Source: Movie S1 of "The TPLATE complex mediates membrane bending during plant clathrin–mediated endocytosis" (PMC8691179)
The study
The authors use live imaging, biochemistry and electron microscopy in Arabidopsis thaliana to ask where the TPLATE complex, a multi-protein endocytosis complex, sits relative to clathrin-coated vesicles and what it does during endocytosis.

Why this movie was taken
It follows TPLATE over time at the plasma membrane of a living root epidermal cell at higher resolution than conventional light microscopy. The cell expresses TPLATE-GFP, shown in greyscale; brighter signal means more TPLATE-GFP near the imaged surface. No other channel is shown. Imaging is TIRF-SIM (lateral resolution about 100 nm); the methods describe 7-day-old seedlings, elongation zone, physiological temperature. Single panel, 120 frames, one every 5 s; the printed clock runs from 00:00 to 09:55 (min:s). Scale bar 5 µm. Yellow circles are annotations added by the authors around structures they selected.

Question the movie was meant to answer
What does the TPLATE-GFP signal look like at individual sites on the plasma membrane, and does its appearance change over time?

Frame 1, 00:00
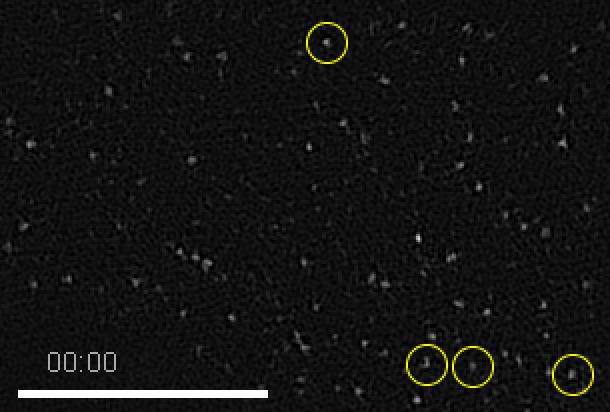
The root epidermal cell is taking up plasma membrane at many small, separate sites, and TPLATE-GFP marks where the TPLATE complex has gathered. In plants this eight-subunit adaptor complex works with AP-2 and clathrin: adaptors bind membrane lipids and cargo, clathrin assembles into a coat, the membrane bends inward against high turgor, and a vesicle is cut free. Other work shows that TPLATE arrives at about the same time as clathrin, with sites typically lasting tens of seconds.

Where TPLATE sits on the bud is the open question. If it lies within the coat, its signal should stay a compact spot; if it is confined to the rim, a wide enough structure should show a dark centre at about 100 nm resolution.

At this moment, dozens of foci are scattered over roughly 100 µm² of membrane, with little signal between them, so the detectable TPLATE near the surface is mostly clustered. Their unequal brightness probably reflects different amounts of TPLATE at sites of different ages, though depth could contribute. Most foci, including the circled ones, are compact or slightly elongated, with no convincing ring. A few lie in short rows, probably neighbouring sites. One frame cannot show whether any site is growing or departing.

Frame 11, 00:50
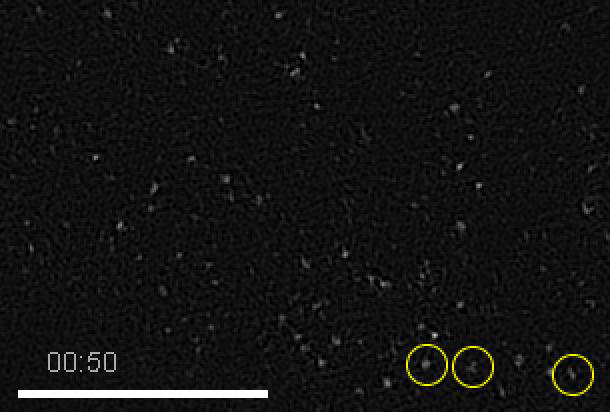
The cell keeps starting and finishing endocytic sites, and TPLATE turns over within tens of seconds. In the membrane below the upper circled site, one new focus emerges at 00:10–00:15, peaks at 00:25–00:30 and is lost by 00:40, all in one place. That fits local recruitment followed by release better than a particle drifting past.

All four circled sites change shape while they hold TPLATE. The upper one broadens around a dimmer centre at 00:20, tightens into a bright spot at 00:35 and is almost gone at 00:45, so its loss is quicker than its stay. TPLATE may have dissociated, or a vesicle may have carried it out of the evanescent field; this channel cannot tell. The leftmost lower site opens into an arc at 00:10, the middle one is C-shaped at 00:10 and 00:35, and the right one is an incomplete ring at 00:20, each between tighter views. Background noise rarely opens a compact spot this far, so TPLATE probably spreads around a centre and regathers, though close neighbours or reconstruction errors could still mimic it.

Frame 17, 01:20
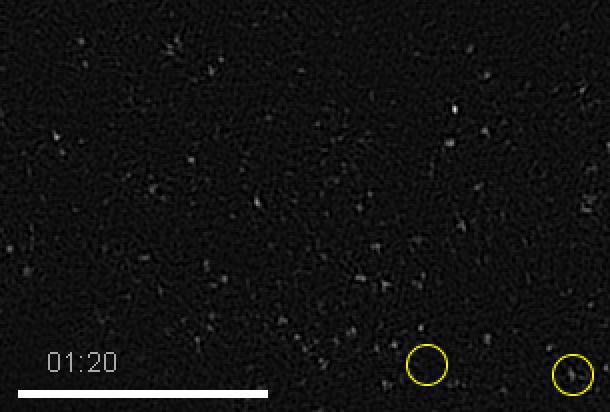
The cell completes two of the three circled endocytic sites, and their TPLATE is arranged differently as they finish. At the leftmost site, TPLATE is tighter and brightest at 01:00–01:10, shrinks to a small spot with about half the signal at 01:15 and is lost by 01:20. A hold of at least 75 s from the movie's start thus ends within 10 s, which suggests coordinated TPLATE release or vesicle departure, still indistinguishable here.

The middle site opens into a ring-like arc with a dim centre at 00:55, as it had earlier at 00:10 and 00:35, then narrows to a short streak by 01:05–01:10 and disappears by 01:15. Reopening at one place makes a single noisy frame an unlikely cause and fits TPLATE around the rim of a wider bud, though close neighbours or reconstruction artefacts remain possible. The right site remains, irregular in outline.

Recruitment continues elsewhere: above the circles, a focus emerges at 00:55, peaks at 01:00–01:05 and is broader and dimmer by 01:20, without clear travel, while a site just below it persists throughout.

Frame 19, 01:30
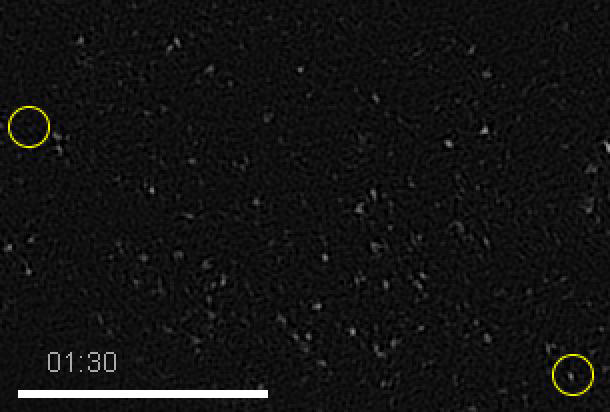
The last of the earlier circled sites gathers its TPLATE signal into one compact spot before weakening. Irregular at 01:20, it is sharp and bright at 01:25, then smaller and dimmer at 01:30 without moving. This could mean that TPLATE concentrated as the bud neck narrowed, or that one of two close sites outlasted the other. A single bright frame cannot decide between them, and the site shows no ring here.

Elsewhere, loss is again fast: the brightest focus of 01:20 is largely gone 5 s later and absent at 01:30, while its two nearest neighbours remain, so release or vesicle departure is controlled site by site. Recruitment balances this loss. In the lower central membrane, one focus appears by 01:25 and strengthens by 01:30, and another just above it grows from a barely detectable signal.

The newly circled patch holds no focus yet, giving a baseline for judging any later recruitment there.

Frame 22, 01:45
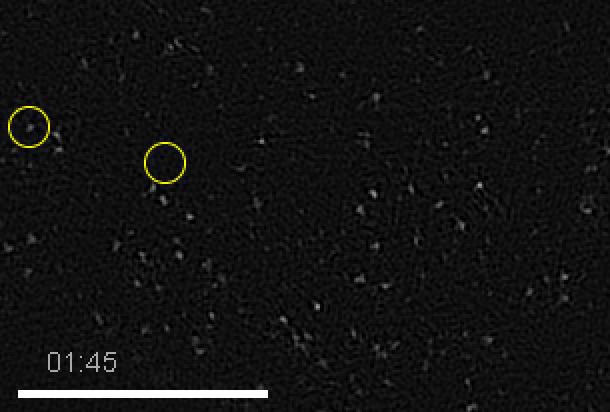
The cell has begun recruiting TPLATE at the circled patch that was empty at 01:30. A small focus appears there by 01:35, is faint at 01:40 and is still present at 01:45, compact and without a ring. That fits an early coat still gathering adaptor, though the signal is too weak to show steady growth. The lower-right circled site, already dimming at 01:30, is gone by 01:35, completing its loss.

Nearby sites progress independently. Just below the newly circled, still empty patch, one older focus weakens by 01:45, a second emerges by 01:40 and strengthens, and a third, sharp by 01:35, holds its position. This sequence fits separate recruitment events better than one particle travelling along the membrane.

In the central membrane, a focus that stayed compact through 01:40 is lost by 01:45. This repeats the long hold and abrupt end, again compatible with either TPLATE release or vesicle departure.

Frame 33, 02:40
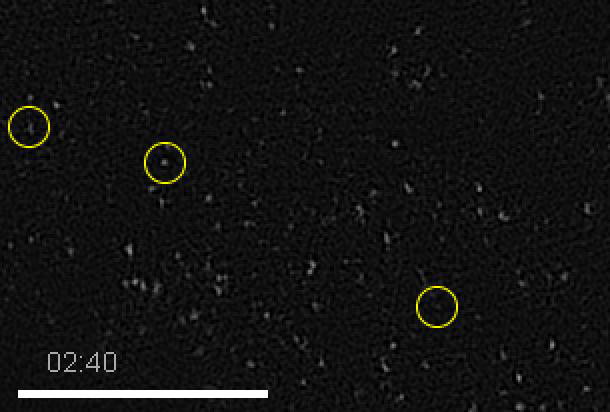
The cell builds TPLATE into sites that briefly open into rings and then close to a spot. At the middle circled site, empty at 01:45, TPLATE is compact at 01:50–01:55, forms a horseshoe at 02:00 and a ring with a dim centre at 02:05, is a bright compact focus by 02:20 and a small dot at 02:40, without travelling. The left circled site is ring-like at 02:05–02:10, tightens at 02:15–02:20, arches open again at 02:25 and is a weak streak by 02:40, about 65 s after TPLATE first appeared; opening can therefore repeat.

Two uncircled sites do much the same: one just below the middle circle opens at 02:10 and 02:25 and is compact at 02:30, and one in the right-central membrane opens by 02:20–02:30 and condenses by 02:40. These shapes are too open for a compact spot blurred by background noise, which supports TPLATE at the bud rim, probably falling below resolution as the neck narrows.

Near the right edge, an elongated loop about 160–180 nm across is clearest at 02:00–02:15. It was already open in earlier minutes, and coated vesicles in Arabidopsis average about 60–66 nm [PMC7012609], so it is probably a wide or clustered assembly. The newly circled lower-right patch has no clear focus yet.

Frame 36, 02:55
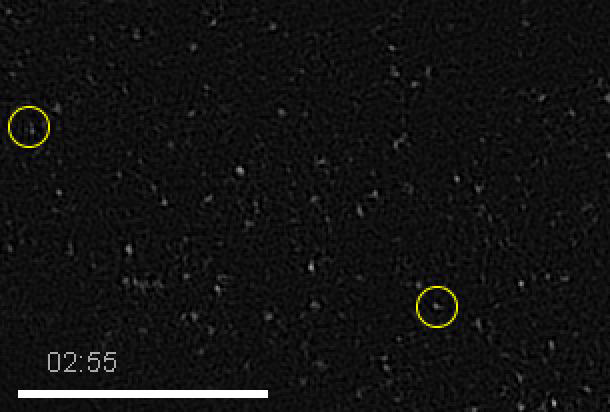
The cell finishes one endocytic site and starts another. At the middle circled site, the small TPLATE spot still visible at 02:40 is gone by 02:45, with no displaced focus to suggest that it slid along the membrane. This site has now gone from compact spot to ring to spot to loss in 50–55 s, near the 42 s average for sites carrying both TPLATE and clathrin in root cells [PMC7012609]. If the ring marks a bud rim, the last spot may be TPLATE gathered at a narrowing neck, with its loss following scission; without a vesicle or clathrin marker, that remains a guess.

At the lower-right circled site, TPLATE is barely detectable at 02:45, faint at 02:50 and stronger at 02:55, as expected for a young coat gathering adaptor. A focus in the central membrane likewise builds in place from faint at 02:45 to bright at 02:55. Both start without a resolvable ring, perhaps because early assemblies are too small.

The left circled site lingers as weak, fluctuating streaks about 80 s after recruitment, so its disassembly is not yet complete.

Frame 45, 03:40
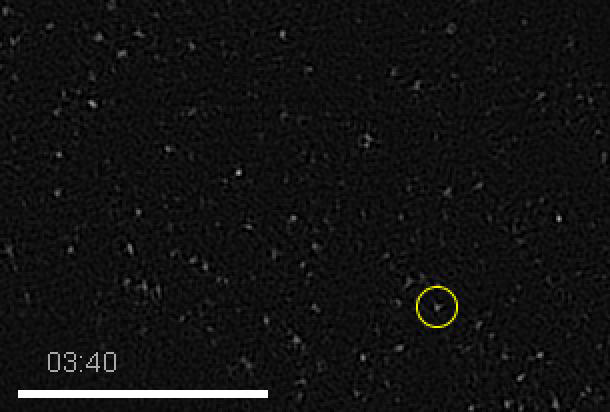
The cell finishes a slow endocytic site while newer ones mature. At the left circled site, TPLATE opens once more into a forked patch with a dim centre at 03:00–03:05, narrows to a streak, gathers into a short, more compact focus at 03:20–03:25, is still distinct at 03:30 and is undetectable at 03:35. The end is therefore abrupt even after a long stay. TPLATE lasted nearly two minutes and opened several times, against little more than 50 s at the earlier middle site, so progress is probably set locally, although a second recruitment at the same place could also explain this.

The lower-right circled site has held TPLATE for about 50 s without travelling. It is compact at 03:25, weaker at 03:30 and slightly irregular at 03:40, with no convincing ring yet.

In the upper-central membrane, an uncircled site is a C-shaped arc at 03:30 and a loop around a dim centre at 03:40. This again fits TPLATE at the rim of a wide bud. The persistent row of foci in the lower-left membrane, which briefly looks arc-like at 03:25, shows that close neighbours can mimic part of such a ring.

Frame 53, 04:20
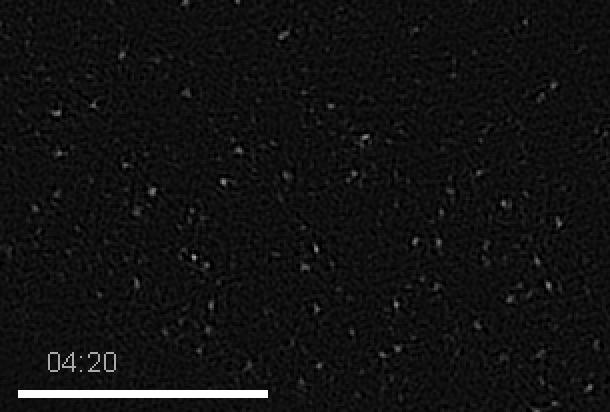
The cell finishes the lower-right circled site after TPLATE there has partly opened and closed again. TPLATE is C-shaped at 03:50, compact at 03:55, a bent arc at 04:00, and a small compact spot at 04:10; it is almost gone at 04:15 and undetectable at 04:20, roughly 80 s after it appeared. The opening never becomes a full ring, perhaps because the bud is small or TPLATE does not line the whole rim. The last compact view followed by loss within about 5 s fits a narrowing neck, but release without scission would look the same.

The upper-central site behaves differently. TPLATE surrounds a dim centre in most views from 03:40 to 04:20, about 140 nm from rim to rim, with one side usually brighter. The dim centre survives averaging over this period, so frame noise cannot explain it. It does strengthen the case for TPLATE around a centre, although clustered neighbours or a stalled, wide coat remain possible.

Above the finished site, the cell recruits TPLATE at two places about 0.45 µm apart, both faint at 03:45, stronger by 03:55 and still holding position.

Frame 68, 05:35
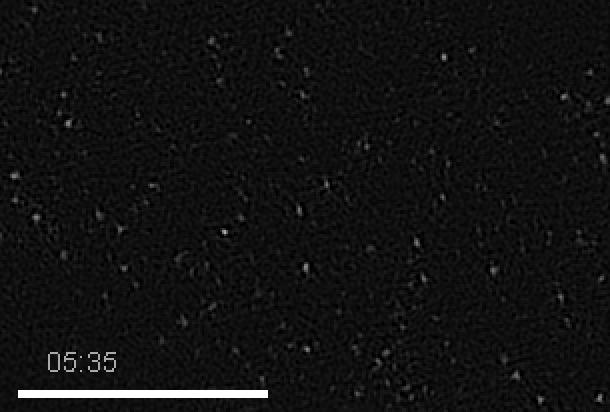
The cell again reshapes TPLATE at a site before losing it. In the upper-left membrane, a small focus at 04:20 arches open around a dim centre at 04:30, is a bright compact spot by 04:35 and again at 04:45, weakens at 04:50 and is gone at 05:00, without travelling. This repeats the sequence of the middle circled site and fits TPLATE at a bud rim that narrows before release or scission, although the open view is brief.

The upper-central loop does not follow that course. It stays open, with a dim centre again at 04:25, 05:10 and 05:25, keeps a width of about 140 nm and weakens without closing to a spot. Its brighter side also changes: it had been mostly toward the right before 04:20 and lies to the left afterwards. TPLATE may therefore exchange around the rim of a stalled, wide coat, or several small assemblies may come and go around one place.

Recruitment continues as older sites end. A compact focus near the finished site, first seen at 05:00, is still in place at 05:35, while a bright site deeper in the left membrane holds through 04:50 and is lost by 05:00. Endocytic turnover thus remains local and unsynchronised.

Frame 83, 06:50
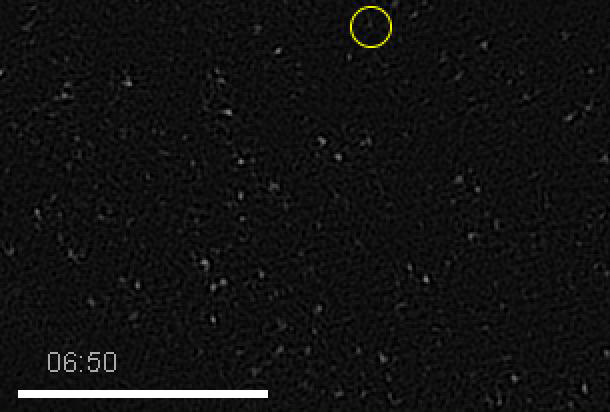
The cell again condenses TPLATE into a compact spot before losing it. Just below the centre of the membrane, one site holds its place from 05:35, is weakest near 06:00, recovers by 06:10, is brightest and compact at 06:25 and is lost by 06:30, so its strongest signal ends within 5 s. This late concentration and sudden loss fit the proposed narrowing of a bud neck before scission, although no preceding ring is clear, so renewed recruitment could explain the brightening equally well.

The upper-central patch, the place of the earlier loop, forms an uneven arc at 06:00, loses its TPLATE to background by 06:15 and stays empty through 06:25. A weak signal is back at the same place by 06:30–06:35. About 15 s without detectable TPLATE favours repeated assembly at one place over a single stalled coat, though a brief retreat from the surface could mimic it.

Nearby, two new foci are clear by 06:25 and still separate at 06:50, so recruitment replaces finished sites. The newly circled patch shows only a trace, too faint to call a site.

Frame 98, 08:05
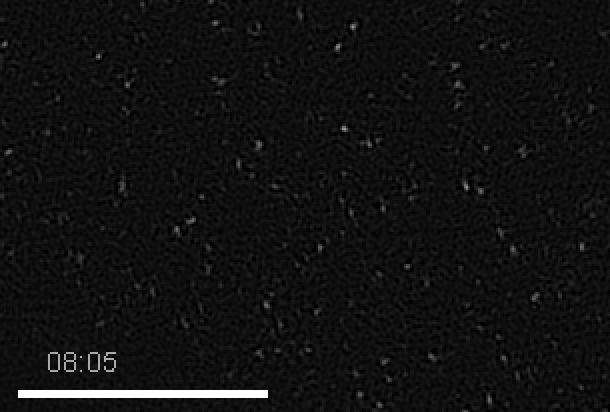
The cell runs the circled site through a short TPLATE cycle with an open phase. The trace at 06:50 is a small compact focus at 06:55, bends into an arc around a dim centre at 07:05–07:10 and again, as a clear horseshoe, at 07:20. It regathers at 07:25, broadens at 07:30, is a small spot at 07:35 and is lost by 07:40, so the cycle lasts about 45 s. The arc opens the same way in successive frames, so it is probably real: TPLATE may line one side of a bud rim, or two assemblies may lie side by side. A distinct focus just below, bright by 07:15, outlasts it to 07:55 and is gone at 08:00, so neighbouring coats still finish independently.

In the central membrane, the cell replaces the two foci of 06:50: one is lost by 07:15, the other by 07:30, while a third beside them is bright by 07:15 and still holds TPLATE at 08:05. The adjacent upper-central patch again surrounds a dim centre around 07:30, at about its earlier width, which fits repeated assembly at one place, though clustered neighbours could mimic it.

An uncircled site in the upper membrane alternates between spot and open shape: compact at 08:00, it is ring-like at 08:05.

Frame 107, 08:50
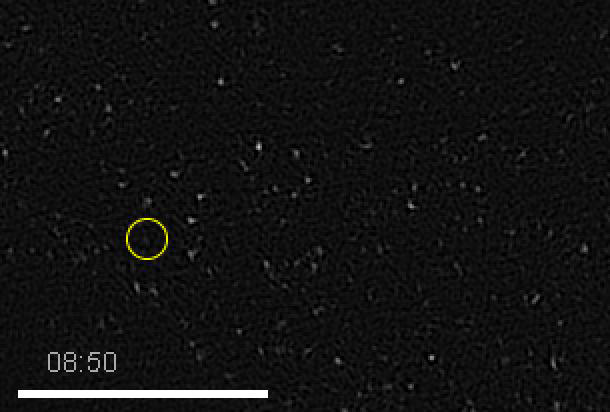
The cell clears some endocytic sites while keeping TPLATE at others only a few hundred nanometres away. Above and beside the newly circled patch, one member of a close pair loses TPLATE by 08:20, but its neighbour stays in place to 08:50. Below that survivor, a third focus is clear by 08:30, compact at 08:40 and weaker and irregular at 08:50, so these probably act as separate coats despite their proximity.

In the central membrane, the focus first bright at 07:15 is compact at 08:10 and lost by 08:15, after about a minute. Farther left, another site holds TPLATE throughout and is brightest and compact at 08:50, perhaps concentrating before departure, though its fate is not yet visible.

The upper-membrane ring of 08:05 closes to a compact spot by 08:10, is a small focus at 08:20, shows a fainter ring at 08:25 and then breaks into weak, irregular patches, with no clear focus at 08:50. TPLATE can thus open and close within 5 s without being lost, so a compact view alone does not mark the end of a bud; at this signal level, fluctuation may contribute. The circled patch is still without a clear focus, giving a baseline for later recruitment.

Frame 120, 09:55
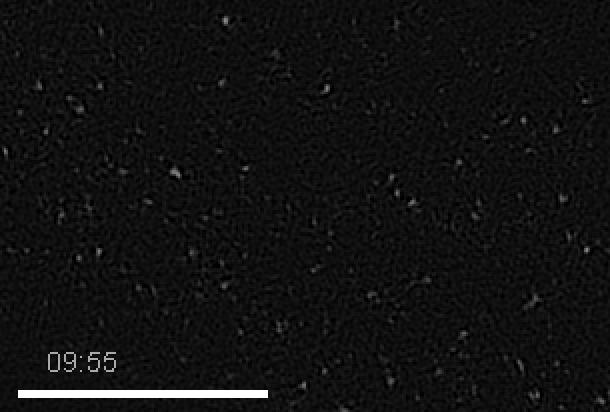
The cell takes the circled site through one more open-to-compact TPLATE sequence. Barely above background at 08:50, TPLATE is a faint focus at 08:55, an uneven arc at 09:10 and a bent streak at 09:20–09:25, and it surrounds a dim centre at 09:30. It gathers into a compact spot at 09:35, broadens again at 09:40, is compact once more at 09:45 and is gone at 09:50. Closing is therefore not a single step, but the last view before the abrupt loss is again compact, without travel. That fits TPLATE at a rim that narrows before release or scission; clathrin is not shown, and the early opening is faint.

Just above, a neighbouring site broadens into an arc at 09:15–09:20, is compact by 09:25–09:30 and only weakens by 09:55, so compaction there does not bring prompt loss. The compact site of 08:50 in the left-central membrane is bright and compact at 09:10 and lost by 09:15, after nearly two minutes.

In the upper-left membrane, a compact focus keeps TPLATE through 09:55 beside a weaker neighbour about 0.3 µm away, separate assemblies that could pass for one structure at lower resolution. The opening and closing therefore recur but are not universal.

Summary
The root epidermal cell internalises membrane at many small, independent sites. In plants, TPLATE works with AP-2 and clathrin to build a coat that bends membrane inward against turgor. Throughout 00:00–09:55, about 70 TPLATE sites are detectable at any time; most stay within about 100 nm of where they start, last tens of seconds (middle half 45–85 s among those lasting at least 20 s) and are often lost within 5–10 s, while new sites keep the population going. At one circled site, TPLATE is compact at 01:50, surrounds a dim centre at 02:05, is compact again by 02:20, and is gone by 02:45. Another forms a horseshoe at 07:05–07:20, regathers and is lost by 07:40. Another is open at 09:30, compact at 09:45 and gone at 09:50. Some open and close more than once, and one lasts nearly two minutes, ending by 03:35. The opening and closing fit TPLATE at a bud rim that narrows toward scission, but neither clathrin nor vesicle release is shown.

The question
The movie answers this in large part. TPLATE appears mostly as compact or irregular foci, and at a minority of sites as a ring or arc with a dim centre; about one in ten tracked sites shows this clearly. Every circled site opens at least partly at some moment. These shapes are more open than a compact spot on the movie's background noise would look, several keep the same form over successive frames, and arcs at different sites face different ways. Random noise, or an artefact with one fixed direction, is therefore unlikely, although close neighbours and other reconstruction errors are not excluded. The appearance changes over time: across the tracked sites, TPLATE is on average tighter in the last 10 s before loss than in mid-life at equal brightness. The order is not universal: the upper-central loop stays open, about 140 nm across, from 03:30 to about 06:05, and the ring at 08:05 closes by 08:10 and reopens faintly at 08:25. Rim localisation is supported, not proven, by this channel. A review places the complex at the rim, outside the eventual vesicle, citing work that includes this study [PMC11361644].

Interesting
1. The upper-central site holds an open loop for about two and a half minutes, its brighter side changes, it is empty at 06:15–06:25, and an arc of similar width returns by 07:30. The right-edge loop at 02:00–02:15 is wider still. Coated vesicles in Arabidopsis average about 60–66 nm [PMC7012609], so these may be stalled wide coats or several sites around a membrane hotspot. I am confident that the loop persists, less so about reuse; imaging with clathrin and AP-2 markers, compared with chance overlap, would test it.

2. TPLATE lifetimes at circled sites range from about 45 s to nearly two minutes, against 42 s on average for sites carrying TPLATE and clathrin in root cells [PMC7012609]. Cargo load, coat size or local membrane tension may set the pace. I am fairly sure that lifetimes vary, but not why; tracking with labelled cargo and mild osmotic shifts could separate these causes.

3. When TPLATE closes from open to compact, total signal changes little: it stays within about 10% at 01:20–01:25, 02:15–02:20 and 09:30–09:35, while the spot becomes sharper and brighter. That favours existing molecules gathering, as at a narrowing neck, over late recruitment. Confidence is moderate, since these are three events in a reconstructed image whose brightness is not strictly linear; imaging a dynamin-related protein would time scission.

